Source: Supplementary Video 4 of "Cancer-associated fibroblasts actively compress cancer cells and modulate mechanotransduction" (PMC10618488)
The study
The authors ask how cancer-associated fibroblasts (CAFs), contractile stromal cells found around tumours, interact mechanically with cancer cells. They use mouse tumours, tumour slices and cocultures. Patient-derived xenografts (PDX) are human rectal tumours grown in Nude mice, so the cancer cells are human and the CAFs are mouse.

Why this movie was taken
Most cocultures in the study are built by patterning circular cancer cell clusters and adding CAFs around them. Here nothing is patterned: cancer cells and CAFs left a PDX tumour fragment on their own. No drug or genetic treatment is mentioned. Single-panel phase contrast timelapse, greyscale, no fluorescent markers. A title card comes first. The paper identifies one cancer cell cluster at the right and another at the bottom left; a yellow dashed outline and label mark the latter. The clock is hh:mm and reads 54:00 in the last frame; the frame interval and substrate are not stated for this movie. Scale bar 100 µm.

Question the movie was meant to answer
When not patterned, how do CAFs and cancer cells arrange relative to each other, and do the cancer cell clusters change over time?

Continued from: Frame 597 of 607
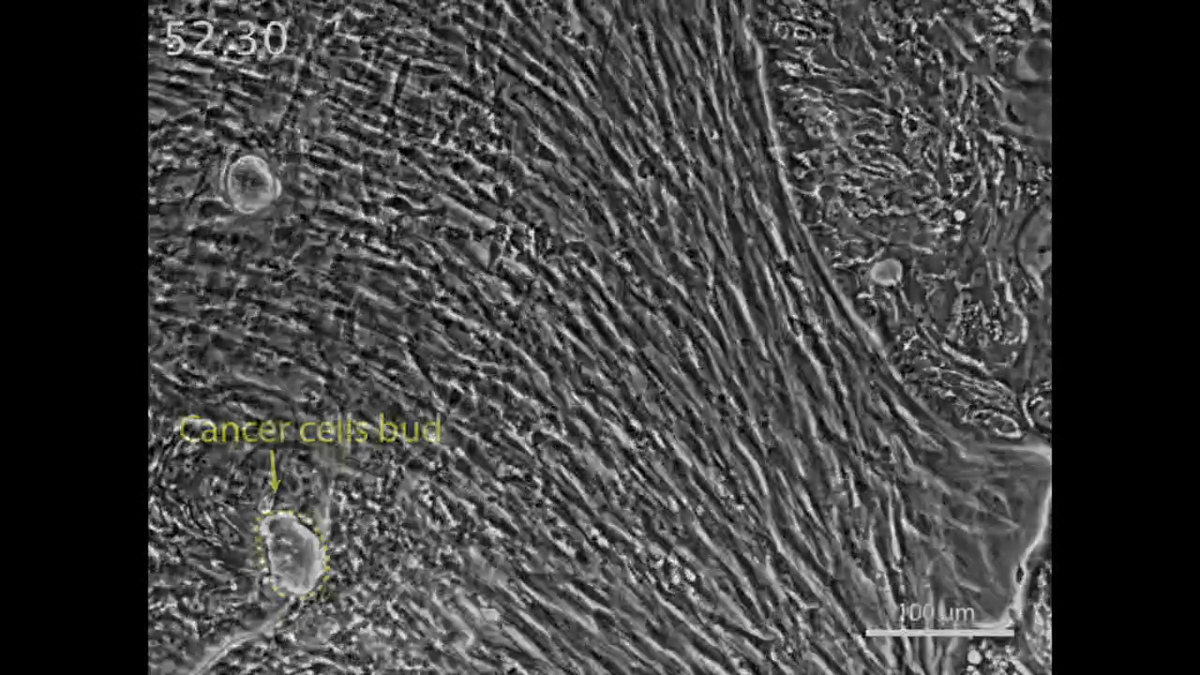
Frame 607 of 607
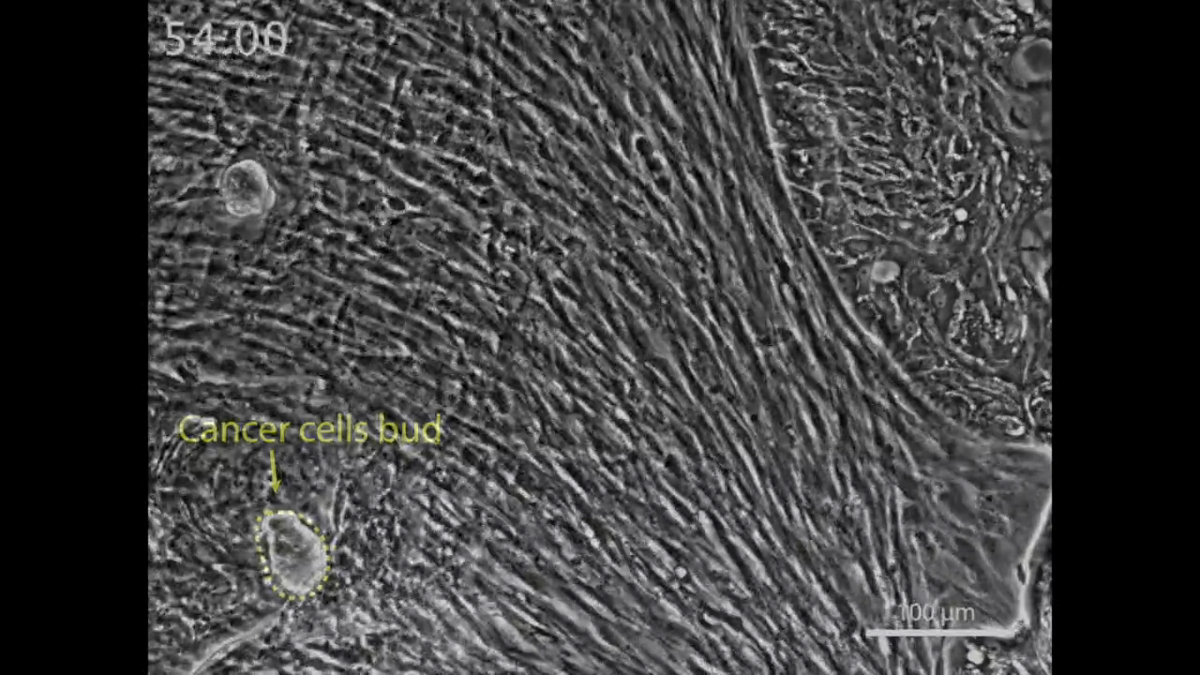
The coculture ends in a near-steady arrangement: over these 90 minutes the bud keeps its size and compact form, the right-hand border holds its smooth arc, and the CAFs keep their diagonal order while individual outlines change. A cluster of small bright bodies among the CAFs thins to one or two, probably debris or blebs dispersed by cell movement. The small island's edge becomes lobed again, so its outline fluctuates, perhaps through bulging surface cells, without net compaction.

The right-hand sheet remains ridged, with its roughness little changed since about 49:00; flat areas with nuclei persist lower down and its smooth body barely changes. Whether this second episode would have reversed like the first is not shown.

Over 54 hours, then, unpatterned CAFs lie between and along cancer clusters, and part of one flat cluster becomes a compact bud, with flat cells probably left around it, while the large one remains a broad sheet. A smaller cluster may be easier for CAF tension to close around, but a complete ring was never resolved, and this movie cannot separate CAF squeezing from epithelial self-contraction.

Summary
Cohesive human cancer cells and elongated mouse CAFs occupy separate territories from 00:00. The CAF layer acts as a motile, aligned tissue: cells shift individually while bundles keep a common direction, so tension could pass between them along cancer borders, although no force was measured.

Early on, the borders are pulled and partly released. The upper right-hand margin re-emerges from under CAF strands between 07:00 and 07:15, and the lower-left rim and its cells move inward until 09:30, then recoil by about 10 µm. From about 14:15 to 28:45 the lower-left cluster's visible area shrinks: its edges draw in, its cells crowd and its texture becomes granular, while the CAFs between the two smaller clusters flow 20–50 µm toward it and carry the small island along. By 30:15 a compact mass stands out, which rounds and persists at about 40 by 55 µm to 54:00, with flat, probably cancerous cells still around it. The small island also rounds into a bright-rimmed disc.

The large right-hand cluster remains a broad sheet. Its border straightens and shifts both ways by 10–15 µm. Its interior becomes ridged at about 32:00–36:00, mostly clears by 37:30, then ridges again from about 43:15 and stays so to the end. CAF traction, epithelial contraction and growth probably all contribute.

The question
The movie answers the question partly. The arrangement is clear: without patterning, CAFs lie between cancer clusters, parallel to much of their borders (frames 91, 159 and 247). The clusters do change, but differently. Part of the lower-left one goes from a flat sheet to a compact bud (frames 247, 325, 449 and 607), whereas the large right-hand one keeps its extent.

The cause is less clear. Rising cell packing as the edge retreats (frame 279), recoil of the edge (frames 221 to 227) and CAF inflow (frames 279 to 325) fit CAF compression, but the complete ring is the authors' annotation (frame 357), not something I could resolve. Phase contrast cannot prove the bud's height, and without a perturbation epithelial self-contraction remains possible here. In the study's patterned cocultures, blebbistatin and Y-27632 abolish traction and the CAF ring relaxes outward (Supplementary Video 6), which supports a contractile ring but also affects cancer-cell myosin.

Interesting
First, the right-hand sheet becomes widely ridged twice with little border movement, after a small far-side patch at about 22:30 (frames 485, 511, 575 and 595). The first wide episode cleared; the second did not before the movie ended. Contraction of the sheet, junction loosening or fluid between or beneath cells could cause this. I am confident of the recurrence, not the cause. Confocal height imaging with extracellular dye, plus ion-transport and myosin inhibitors, would separate these.

Second, the bud is far smaller than the original sheet, and flat cells with round nuclei remain outside it (frames 441, 449, 511 and 575). The bright rim therefore marks the compact part, not the limit of the cancer cells; in the labelled companion coculture (Supplementary Video 3) flat cancer cells extend well beyond the bud. My confidence that cells stay outside is fairly high, but how many lie under CAFs or died is unknown, since the cluster was cropped by the field. Human-specific nuclear labels and a death reporter would account for them.

Third, both smaller islands become compact while the large one does not. Tension might act more strongly around small, curved clusters. With three clusters, confidence is low. Patterning clusters of different sizes, with CAF or cancer-cell contractility blocked separately, would test it.

